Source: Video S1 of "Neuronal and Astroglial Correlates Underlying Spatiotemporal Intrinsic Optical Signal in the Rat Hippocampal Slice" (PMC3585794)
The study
The authors electrically stimulate the Schaffer collaterals in acute 400 µm hippocampal slices from male Wistar rats (P21–50 for optical work). They record the label-free intrinsic optical signal (IOS), a change in transmitted 700 nm light, together with field potentials, and use drugs to test what contributes to the signal.

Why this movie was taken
It covers the earliest part of the response, from the first stimulus to the onset of the third (stimuli at 20 Hz, 50 ms apart; the second is at 50 ms, frame 83). No drug is mentioned. It is a single-panel false-colour map, not a picture of cells: each square is one photodiode of a 464-element array, covering about 70×70 µm. Colour gives IOS amplitude in arbitrary units, from dark blue (0) to orange-red (about 20). The black arrow marks the stimulating electrode; CA3 (left) and CA1 (right) are labelled. About 0.6 ms per frame; printed clock 0 to 100.6 ms.

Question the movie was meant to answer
Where and when does the optical signal appear in the slice during the first 100 ms after stimulus onset, and does its pattern change over time or differ between regions?

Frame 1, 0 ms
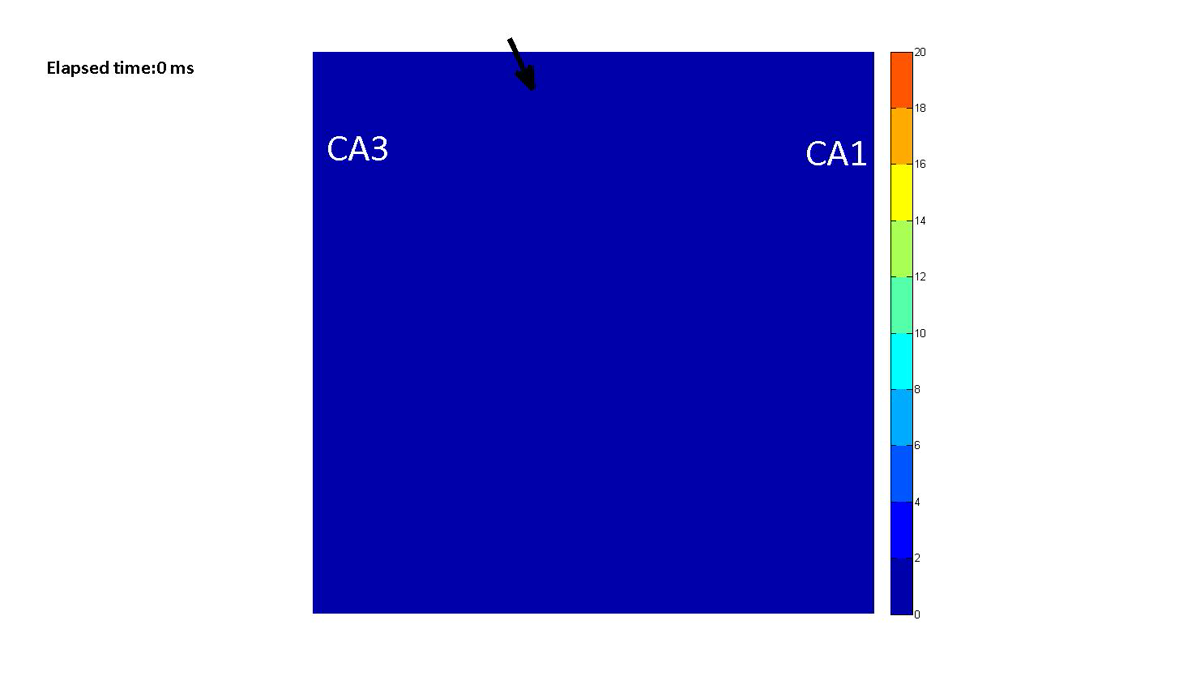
The slice keeps the CA3-to-CA1 pathway, in which CA3 pyramidal cells send Schaffer collaterals through stratum radiatum to release glutamate onto the dendrites of CA1 pyramidal cells. The electrode sits between the CA3 and CA1 labels, somewhat nearer CA3, so a pulse should excite cut-through bundles of these axons directly. From other work, spikes in such thin unmyelinated fibres travel at a few tenths of a metre per second, and AMPA-receptor currents follow within milliseconds. Firing also releases potassium, and astrocytes take up potassium and glutamate. Water that follows these ions can swell cells and shrink the extracellular space, reducing light scatter so that more light passes through.

That swelling is usually described over seconds. The experiment asks whether transmitted light already changes within 100 ms, and whether the change follows the fibres, their synaptic targets or both. Each detector pools many axons, dendrites and glia, so it cannot name the cell responsible.

At 0 ms the tissue is at its optical reference state: every detector from CA3 to CA1 reads in the lowest amplitude step (0–2), including those beside the electrode. This means no evoked optical change yet. It does not mean the neurons are silent, because resting activity and existing differences between layers are probably removed by the baseline.

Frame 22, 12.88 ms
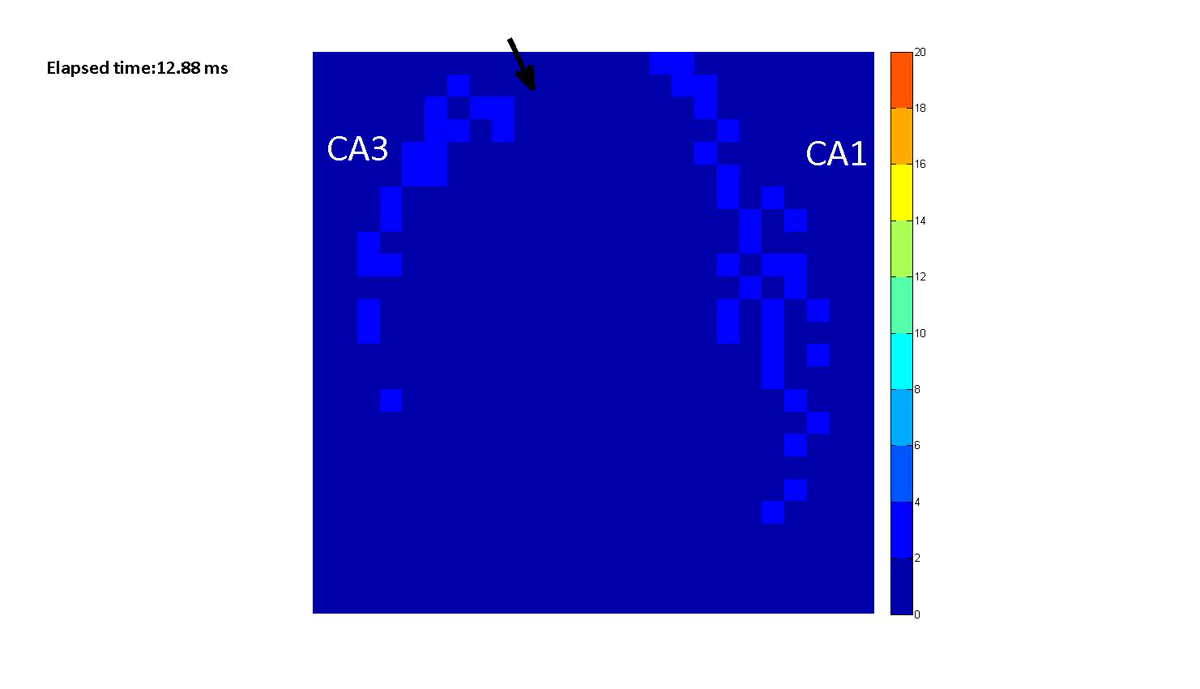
The slice's fast optical response has begun, in two separate bands flanking the electrode rather than as a wave spreading from it. Two CA1-side detectors cross into the 2–4 step at 6.1 ms, roughly 0.7 and 1.1 mm from the electrode. CA3-side tissue joins by about 8.6 ms, and by 12.88 ms both regions hold curved, patchy bands, longer on the CA1 side. Every detector stays on once it crosses, which argues against noise.

Schaffer collateral spikes could travel that far and release glutamate within 6 ms, but 6 ms is only when 2 units are reached; the change may begin sooner. The CA3 band may reflect backward-travelling spikes and CA3-to-CA3 synapses, as suggested for similar slices (PMC4455916). Small, rapid swelling of axons, terminals, dendrites or cell bodies could change light scatter this early; bulk glial swelling is probably slower, though astrocytic glutamate uptake can start within 5 ms.

Layers are unmarked, but the thin outer CA1 arc is probably the pyramidal cell layer: in similar slices the signal appears there before stratum radiatum (PMC4455916). Tissue between the bands may be changing below the 2-unit step, so crossing order need not equal activation order.

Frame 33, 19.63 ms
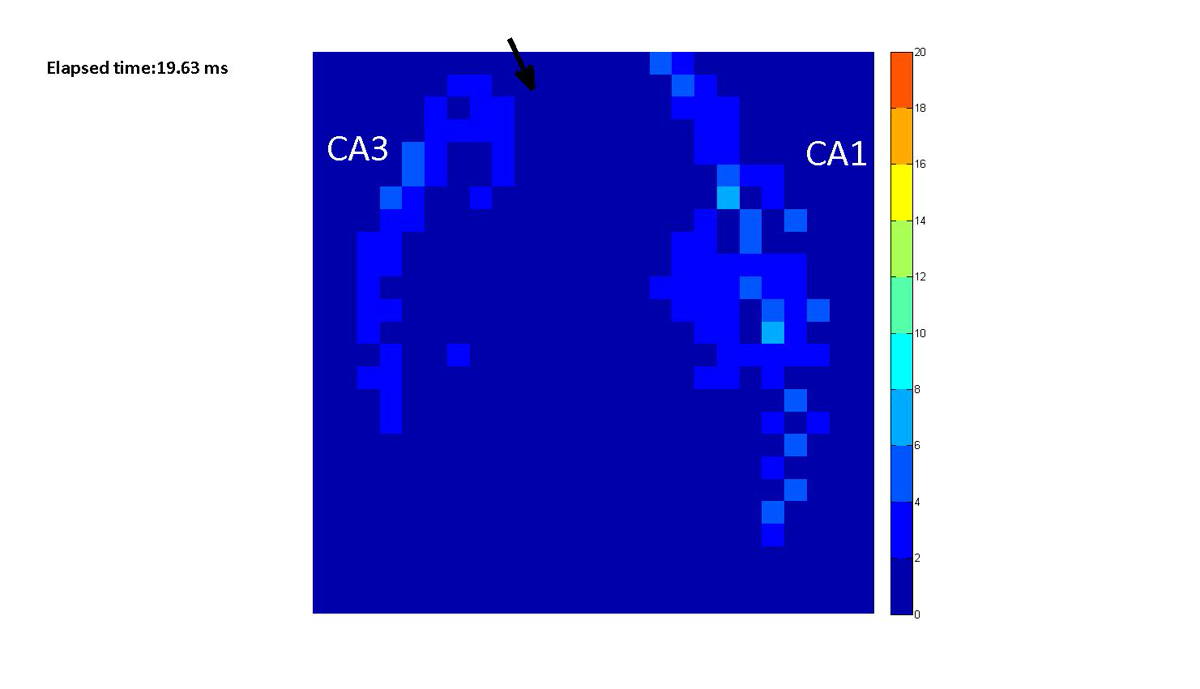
The slice's signal keeps building after this single pulse, mainly by strengthening where it began. The strongest CA1 sites, about 0.7 and 1.1 mm from the electrode where the response first appeared, reach the 4–6 step at 13.5 ms and the 6–8 step by 19.63 ms. CA3 reaches 4–6 at 17.8 ms, so its lag behind CA1 has grown from 2.5 to about 4 ms. CA1 has crossed 2, 4 and 6 units at nearly even intervals, a rise that points back almost to the pulse itself and leaves little room for a true 6 ms latency.

Directly evoked axon spikes should have passed within a few milliseconds, so the signal does not track the spike. The steady rise suggests accumulation, probably of ions and water entering cell bodies, dendrites and terminals. Caution is needed: the same laboratory states that one stimulus alone does not evoke this signal, and it smooths its traces by local regression (PMC4455916), which could spread later growth into this early period.

The CA1 response also widens inward from the outer arc, probably into stratum radiatum, while CA3 fills in along its length and near the electrode. This could mean recruitment across a dendritic layer, or weaker sites crossing threshold late. Most intervening tissue stays below 2, so simple outward diffusion from the electrode is a poor fit.

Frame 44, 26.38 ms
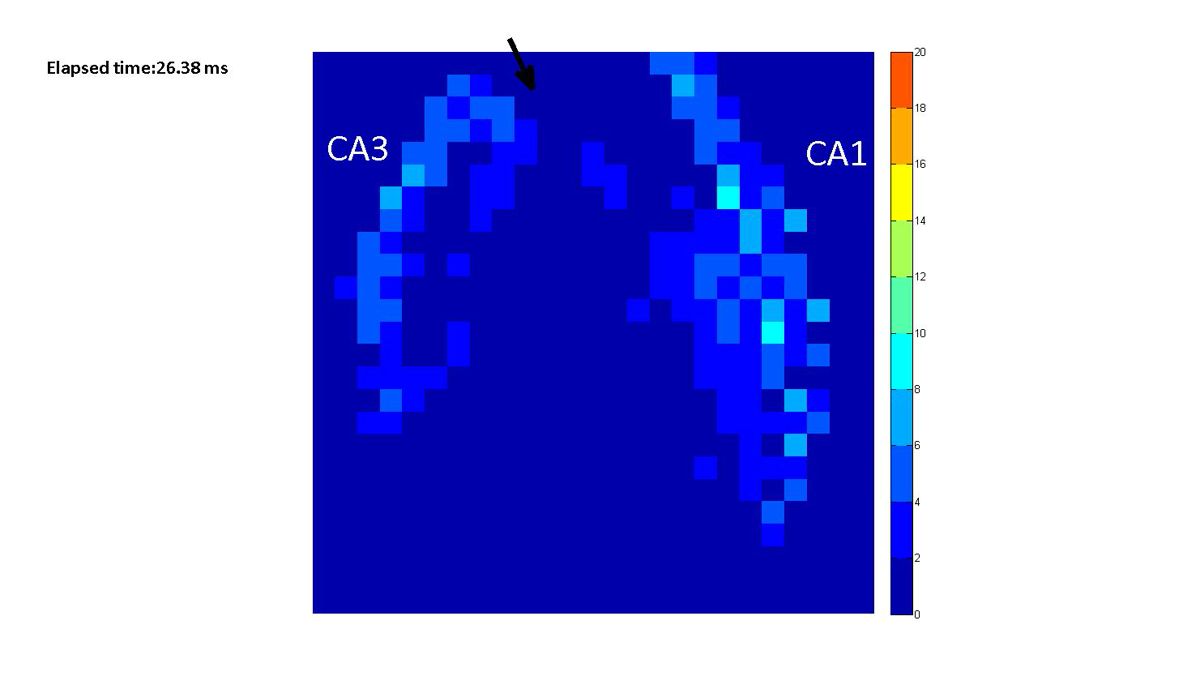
The slice's signal is still building, with the second pulse more than 20 ms away. The same two leading CA1 sites reach the 8–10 step by 26.38 ms, and CA3 reaches 6–8 at 25.8 ms, with no plateau in either region. AMPA currents usually fade over this time, so slower processes probably sustain the rise: NMDA-receptor current, chloride entry during feedforward inhibition, or potassium uptake with water following.

CA3's delay behind CA1 has lengthened from 2.5 ms at the first step to about 6 ms at 6–8. CA3 probably starts at a similar time but rises more slowly.

CA1 tissue fills in along the far part of its band. Between the bands, four detectors about 0.3–0.4 mm from the electrode join one by one and stay on. They cross later than more distant CA1, suggesting weak responses along the fibre path rather than a spreading wave.

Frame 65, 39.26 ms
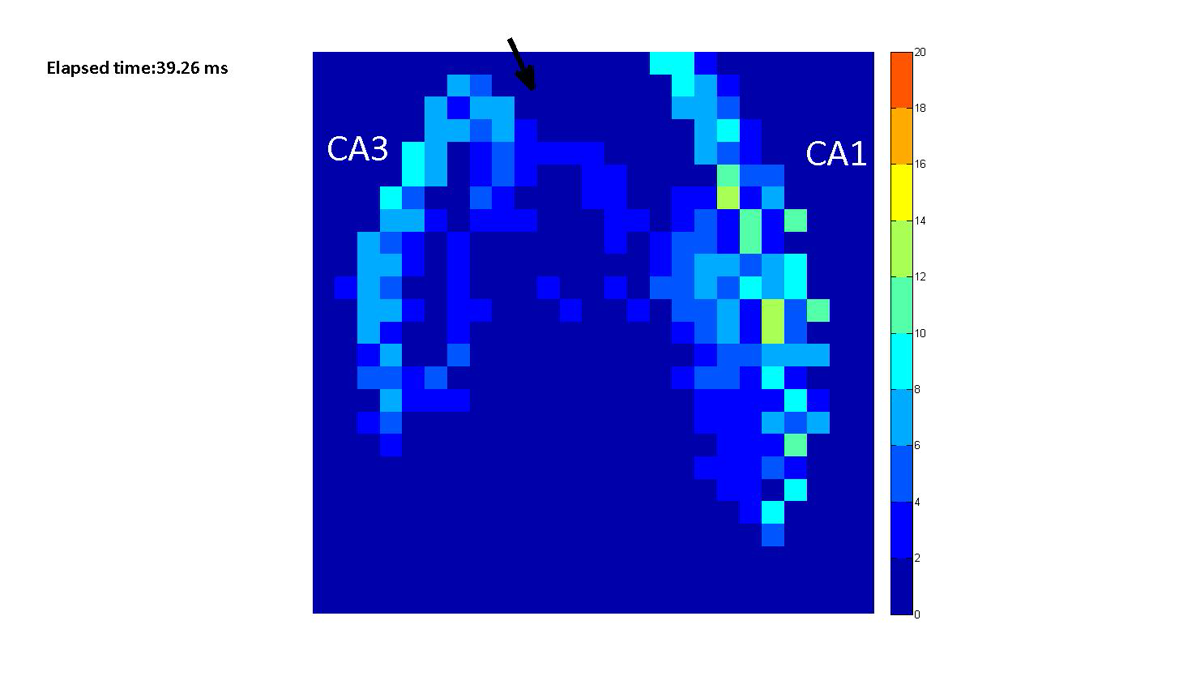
The slice's signal is not just building but gradually speeding up, with about 11 ms left before the second pulse. The leading CA1 sites pass 10 at about 32 ms and 12 at about 37 ms, gaining 2 units every 5.5 ms where the first steps took 6–7 ms. CA3 passes 8 at about 34 ms. Across the steps so far, CA3 takes about 1.3–1.4 times as long as CA1, supporting a similar start but slower rise.

A rise that accelerates long after the spike would fit swelling that adds up because ions and water enter faster than they leave. CA1 may lead because more of its synapses were driven, though tissue optics could also differ.

The CA1 band intensifies without lengthening at its far end. Weakly responding tissue now nearly links the electrode region to CA1, probably along Schaffer collaterals. Its detectors join over about 10 ms or more, far slower than spike conduction, so late threshold crossing remains likelier than propagation. CA3 shows a second, weaker inner strip, perhaps another layer.

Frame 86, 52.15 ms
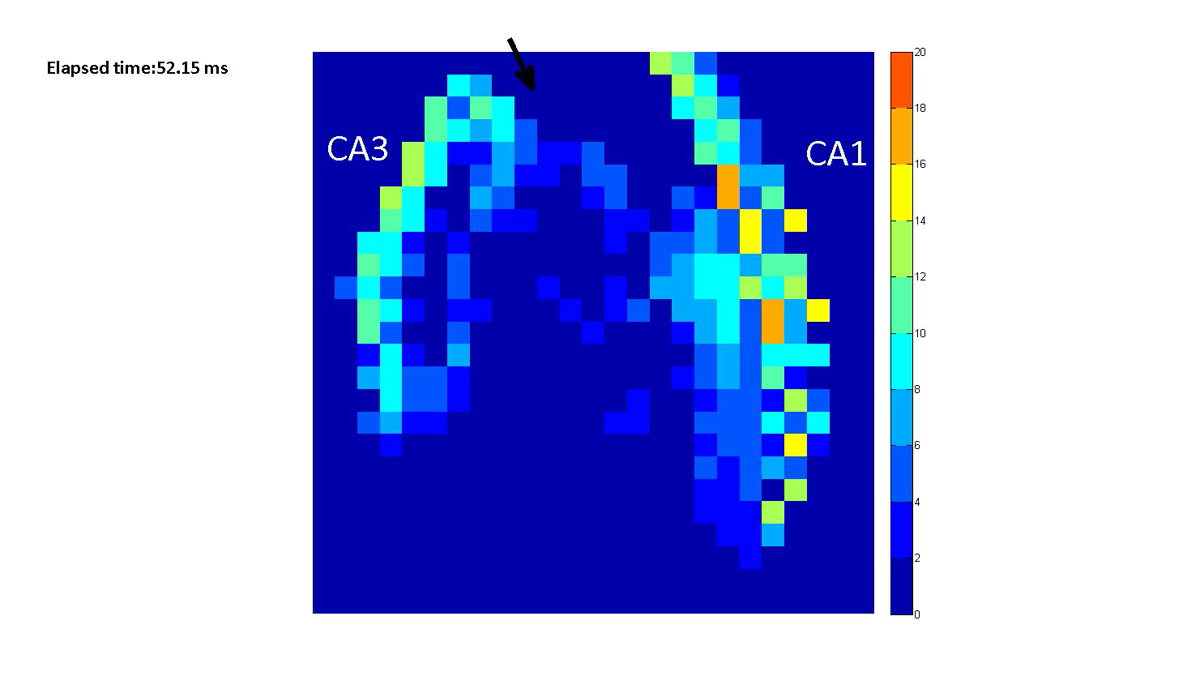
The slice's signal is still summing before the second pulse can have added much. That pulse, at 50 ms, produces no visible step within its first 2 ms. The two leading CA1 sites pass 14 at about 43 ms and 16 by 47.85 ms, now gaining 2 units in about 5 ms. Since this rise keeps quickening before the second pulse, influx probably still outpaces recovery well after fast AMPA currents should have faded, unless smoothing of the traces has drawn later growth backward.

CA3 passes 10 near 41 ms and 12 near 47 ms, 9–10 ms behind CA1, and it too is quickening. CA3 now takes about 1.25 times as long as CA1 to reach a step, the behaviour expected if both follow one accelerating course at different strengths.

The pattern mostly scales up in place. CA1 tissue on the inner side of the band reaches 8–10, perhaps as more of the dendritic layer swells, and CA3's inner strip strengthens. Only a few weak detectors join, including one extending CA1's far end. Shared kinetics with different local gain would explain this better than spread, and the large differences in strength between sites argue against uniform illumination drift.

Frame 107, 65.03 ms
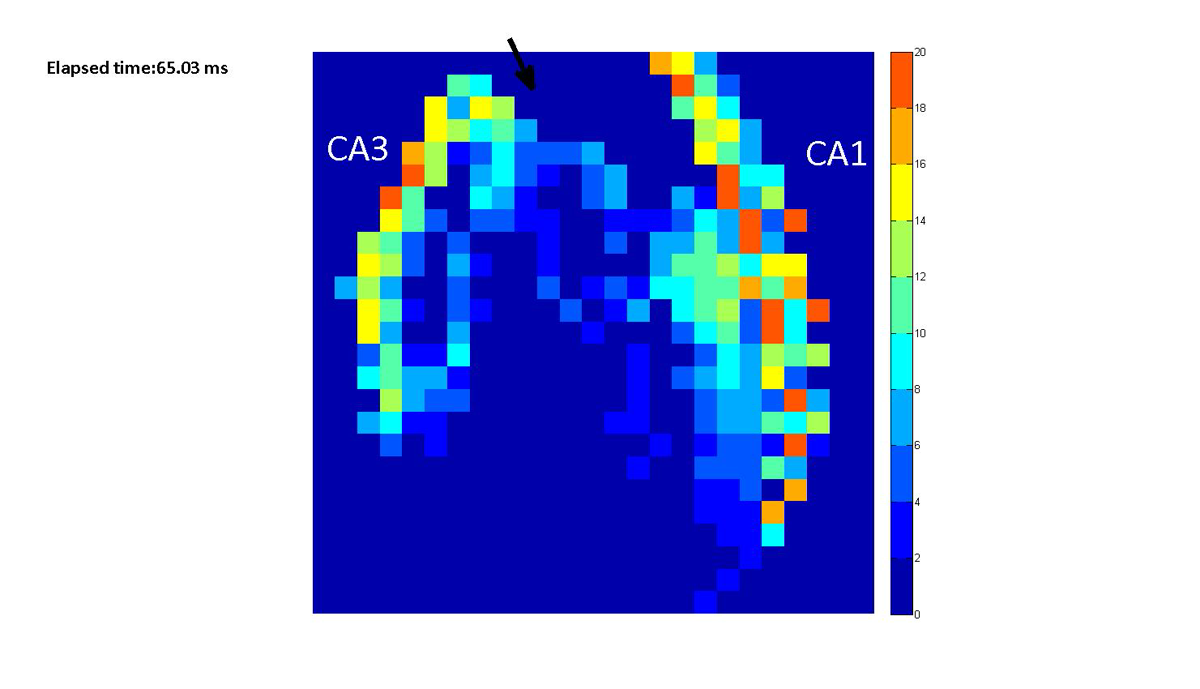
The slice goes on building its response through the second pulse, with no separate step in either region. If that pulse simply repeated the early rise, growth should jump to a clearly faster rate soon after 50 ms. CA3 shows no kink there: it passes 14 near 53 ms, 16 near 59 and 18 near 64, about 2 units per 5.5 ms, only slightly faster than the 6–7 ms of its previous steps. Schaffer synapses often facilitate at 50 ms intervals, so new influx may be replacing a fading first response, or slow water entry may smooth both. The recording may also hide a kink, since the same laboratory smooths such traces (PMC4455916). Scaled drift is possible but unlikely to dominate: in similar slices, blocking ionotropic glutamate receptors leaves only about 16–23% of the full-train signal in CA1 and CA3.

The leading CA1 sites enter the top step (18–20) at about 53 ms, nearly 12 ms before CA3. Beyond that, the colour scale hides their growth. More CA1 sites follow, and inner CA1 tissue reaches 10–14, consistent with broader dendritic involvement. At CA1's distal end, the farthest detector crosses before the one linking it to the band, again favouring local threshold crossing over a travelling wave.

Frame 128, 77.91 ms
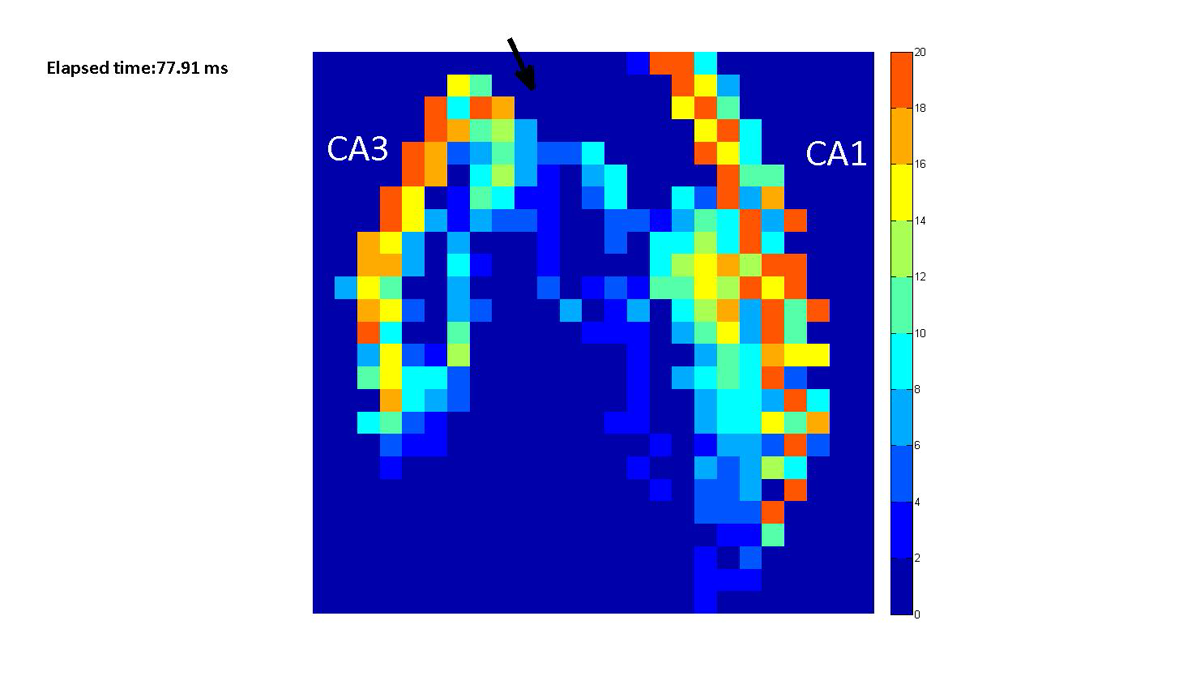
The slice is still adding to its response about 28 ms after the second pulse, with neither region recovering or levelling off. The leading CA1 sites are off the scale, so inner CA1 tissue, probably stratum radiatum, is now the better gauge. Its strongest site rises from 12–14 to 16–18, passing 14 near 69 ms and 16 near 75.5 ms. Its steps took about 12, 10.5 and 10 ms early on, then 9, 8, 7.5 and 7, so it quickens smoothly from before the second pulse and gives no sign of a separate contribution from that pulse.

CA3 grows mainly within its existing outer band, where top-step detectors increase from two to eight, and its inner strip reaches 12–14. At CA1's far end, weak tissue strengthens and fills in, while most tissue between the regions remains below 6.

Some neighbouring CA1 detectors, about 70 µm apart, still differ by over 10 units. Such sharp contrasts suggest that local cell arrangement, activity or optics scales the signal at this stage; they argue against ions or water simply diffusing across the slice.

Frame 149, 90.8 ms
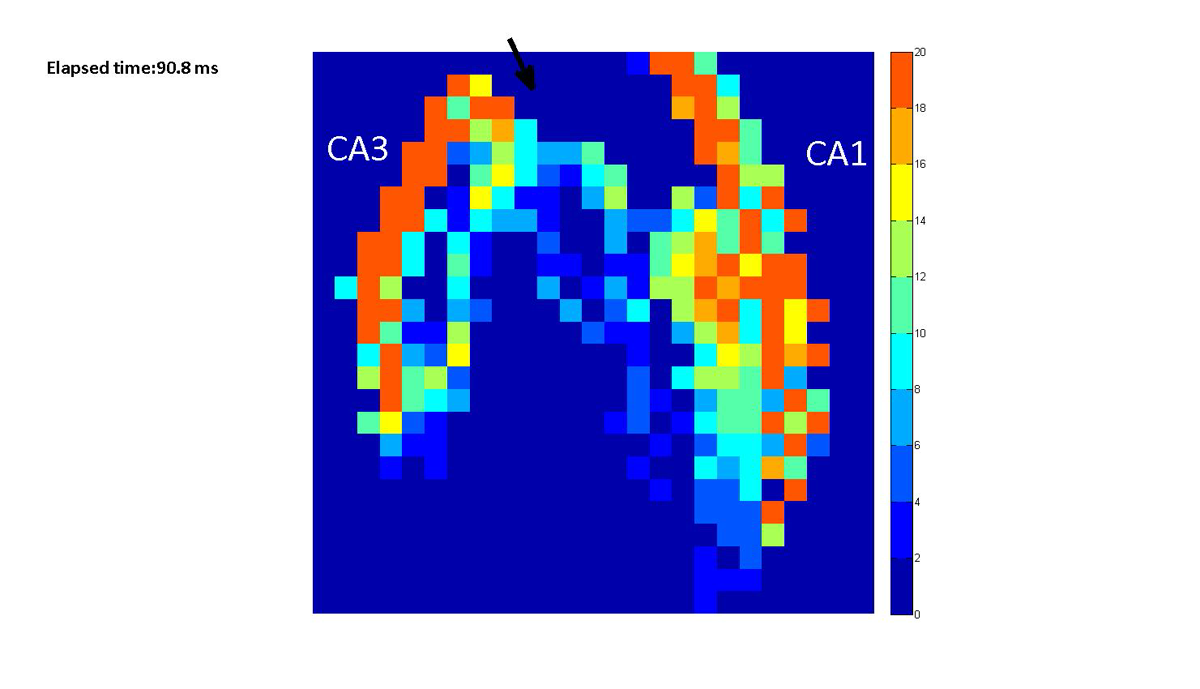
The slice is still adding to its response 40 ms after the second pulse, with no plateau, so swelling probably continues to outpace recovery. CA3 is catching up within its existing outer band, where top-step detectors rise from eight to twenty-five. Its inner strip reaches 14–16. With leading sites in both regions now off scale, their true amplitudes can no longer be compared.

Inner CA1 tissue first enters the top step at about 82 ms, and a neighbouring site passes 16 near 83 ms and 18 near 90 ms. That is close to its pace just before, so a late, distinct effect of the second pulse is not apparent here.

Tissue about 0.4 mm from the electrode on the CA1 side climbs from 8–10 to 12–14, probably as fibres and their local synapses contribute. The far CA1 end strengthens slightly without lengthening. Weak and strong sites still rise in place along the same time course, favouring local gain over spread.

